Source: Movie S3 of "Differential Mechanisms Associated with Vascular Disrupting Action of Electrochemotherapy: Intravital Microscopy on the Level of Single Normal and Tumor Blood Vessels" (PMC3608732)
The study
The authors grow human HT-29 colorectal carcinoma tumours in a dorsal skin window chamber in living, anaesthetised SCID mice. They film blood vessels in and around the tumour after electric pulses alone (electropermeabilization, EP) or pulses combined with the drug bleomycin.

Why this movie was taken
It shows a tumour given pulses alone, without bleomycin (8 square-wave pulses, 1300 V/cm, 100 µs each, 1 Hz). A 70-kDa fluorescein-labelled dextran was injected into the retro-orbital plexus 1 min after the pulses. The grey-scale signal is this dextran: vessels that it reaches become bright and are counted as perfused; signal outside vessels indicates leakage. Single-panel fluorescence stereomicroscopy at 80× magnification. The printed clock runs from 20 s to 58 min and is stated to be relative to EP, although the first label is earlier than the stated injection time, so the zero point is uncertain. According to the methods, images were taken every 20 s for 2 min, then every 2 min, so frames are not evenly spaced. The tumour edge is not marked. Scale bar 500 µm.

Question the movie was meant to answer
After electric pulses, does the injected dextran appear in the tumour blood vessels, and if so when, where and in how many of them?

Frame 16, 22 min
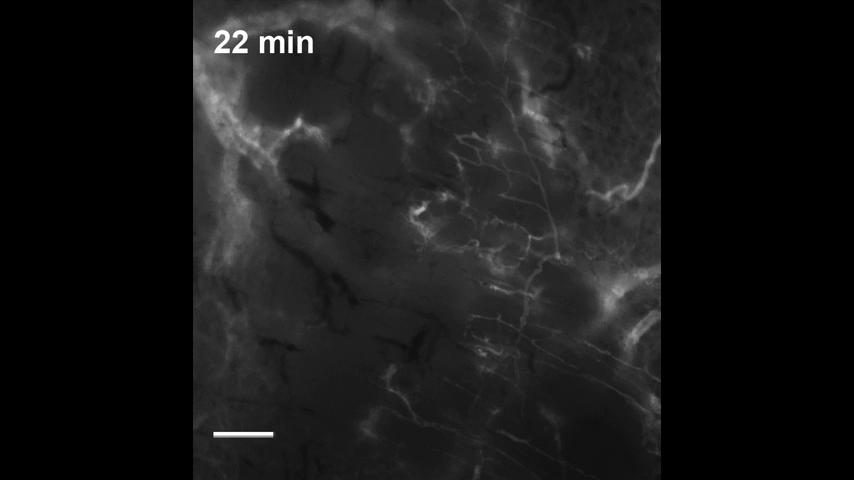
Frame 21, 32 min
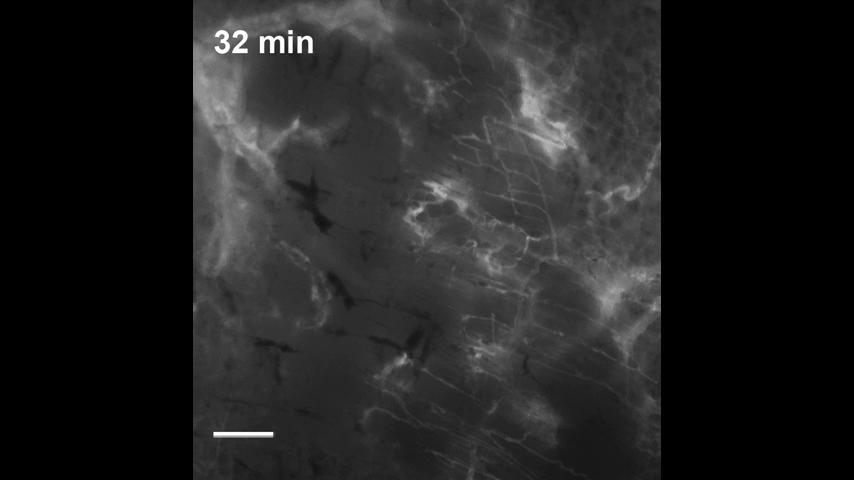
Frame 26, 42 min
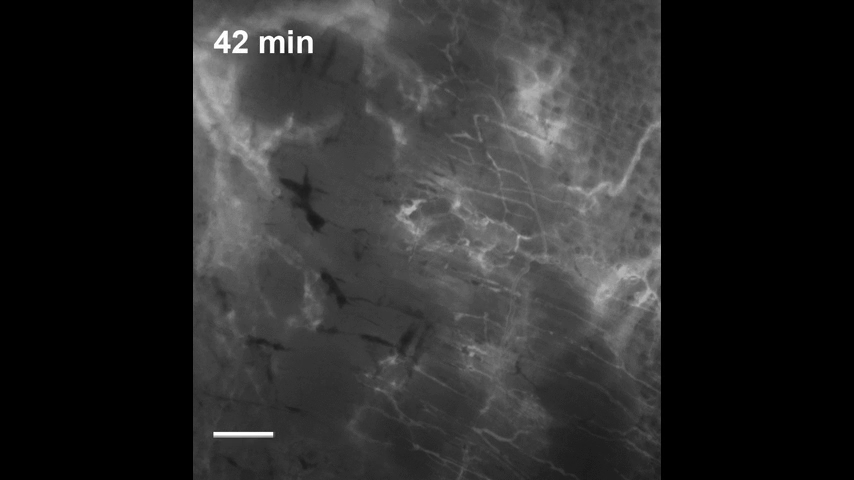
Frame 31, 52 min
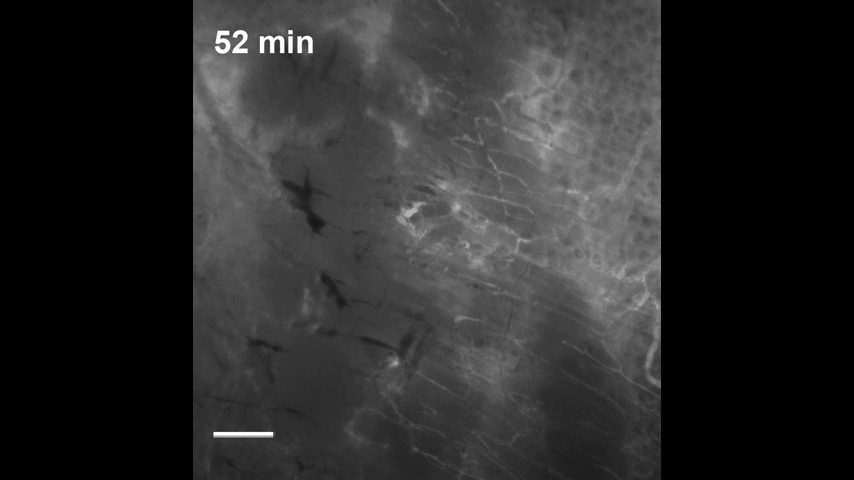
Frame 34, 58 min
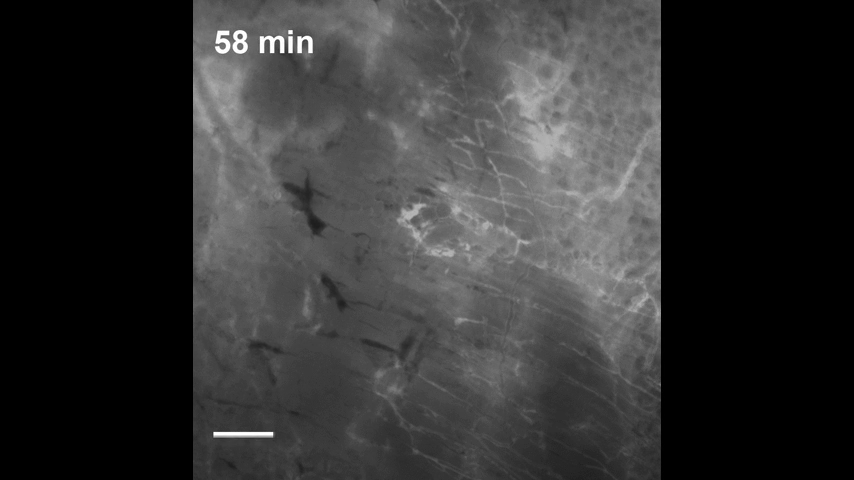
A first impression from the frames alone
A roughly 1-mm rounded domain stays unfilled and low in dextran while vessels around its rim fill and leak: a candidate tumour nodule. Frames: wide vessels curve around a smooth-edged dark domain, about 0.8-0.9 mm across by the scale bar. Haze builds at its rim for more than 40 min, but its interior stays darker and gains no bright vessel. Short dark strokes inside it resemble unfilled vessels. Similar smaller rounded domains lie nearby. Established: compact tumour nodules often have peripheral feeding vessels and slow interstitial transport. Inference: this may be the tumour itself, with perfusion returning to host tissue around it but not inside. That would bear directly on the movie's question, which the notes left open because no edge is marked. A fat lobule, lymph node, thicker tissue or shading would look similar.

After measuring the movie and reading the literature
A vessel-poor patch, probably not the tumour outline
In one pulsed tumour, a rounded dark patch gains almost no bright vessels while its edge fills and leaks, but its interior brightens as much as ordinary tissue nearby and it is too small to be the whole tumour; whether it had working vessels before the pulses was not filmed.

Untested first: nothing shows this patch before the pulses, and nothing labels tumour cells. What the tissue is, and whether its vessels ever worked, cannot be settled from this movie.

What is seen. From about 16 min, vessels at the upper left fill and leak, and outline one rounded dark patch that stays in register with the tissue to the end. Its lower part is almost free of vessel-like lines, bright or dark: of 897 overlapping windows elsewhere in the field, 0, 0 and 2 had as few of both in early, middle and late frames. Its upper part is different. Dark strokes are real there and line cover is only somewhat below the field's.

What is not seen. The patch is not low in dye by the standard of the field. Its brightness rises five-fold from 14 to 58 min and stays at 0.96-1.17 of ordinary tissue. It looks dark because its rim is brighter; interior over left rim falls to 0.32 at 22 min and returns to 0.54. On the right it merges into equally dark tissue. Widefield haze may be scattered light, so it does not measure dye in tissue.

Reading. In movie S2 a bed of vessels bright before pulses becomes a dark network after, so shut vessels show as dark lines. Two rounded patches in that tumour had few vessels before and few dark lines after. One of two tumours with a pre-pulse picture in Fig. 2 also has such an area. By analogy I infer that the lower part of our patch was vessel-poor already. Against this, pulsed tumours have low functional vessel density, Fig. 7A shows tumours bright before pulses going dark afterwards, and the upper strokes suggest some shut vessels. Blur or overlying tissue would also erase lines.

Not the whole tumour. Tumours were about 2.5 mm long, and 4 of 4 outlines in Fig. 2 nearly fill the field. The patch is about 0.9 mm by the movie bar and 0.4 mm by Fig. 4, which shows the same field. Those bars disagree about two-fold, so sizes from the movie bar are unsafe.

Known? The paper prints the patch unlabelled and reports, at tumour scale, a dark core with re-perfusing, leaking surroundings. Earlier work reports partial re-perfusion and a surviving rim; avascular regions in window-chamber tumours are recognised. I rate the finding ordinary. The scale-bar mismatch is the most useful by-product.

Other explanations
1. Vessels present but shut by the pulses (about 20%): for it, dark strokes in the upper part, dark ridge cover 19-22%, and low functional density after pulses in Fig. 6A. Fig. 7A shows tumours bright before pulses and dark afterwards amid leaky surroundings. Against it: very few dark lines in the lower part.
2. Thick, blurred or overlying tissue hiding vessels (about 15%): fits the loss of both bright and dark lines; focus inside the domain was not tested separately. A fat lobule or lymph node would fall here; the honeycomb texture of probable fat at upper right is not seen inside.
3. The whole tumour (about 4%): tumours were about 2.5 mm long and outlines in Fig. 2 nearly fill the 80x field in 4 of 4 tumours. The domain is 0.4 or 0.9 mm, too small on either scale.
4. Shading or a fixed object (about 3%): it follows tissue drift.
5. Other (about 3%).
A tumour lobule fed from its rim is compatible with the best explanation and with rival 1; tissue identity is not resolved by the movie. Brightness dips at 24 and 52 min affect all regions and do not create the domain.

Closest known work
Nearest, PMC3608732 (source, opened): dark pulsed tumour with re-perfusing, leaking surroundings. Same pattern, at whole-tumour scale; differs in that this sub-millimetre patch is printed but not discussed.
PMC2361464 (opened, passages): SA-1 tumours, pulses alone or with bleomycin; perfusion drops to about 10% and partly returns; central necrosis with a thin viable rim after electrochemotherapy. No single-vessel view.
PMC3464392 (opened, passages): skin window chamber without tumour; vascular lock and dextran leakage after pulses; no rounded patches in the passages read.
PMC8426228 (opened, passages): window-chamber tumours without pulses; very uneven vessel density, avascular regions named as a feature a tumour may show.
PMC3386940 (search result only, not opened).
Left as new: only the position and time course of one unlabelled patch.

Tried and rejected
Domain as the tumour itself: rejected on size (both scale bars) and on 4 of 4 outlines in Fig. 2. Domain as excluding dextran: rejected against reference tissue. Lens shading: rejected by registration. 'No vessels inside' for the whole domain: narrowed to the lower part after the window test. Threshold sizing of the S2 patches failed, as the region leaked to the frame edge. Registration before frame 11 was unusable. Round-cell spacing and vessel width as checks on the scale bars were too loose to decide which is right. The 897 windows overlap, so the counts are ranks, not independent samples.

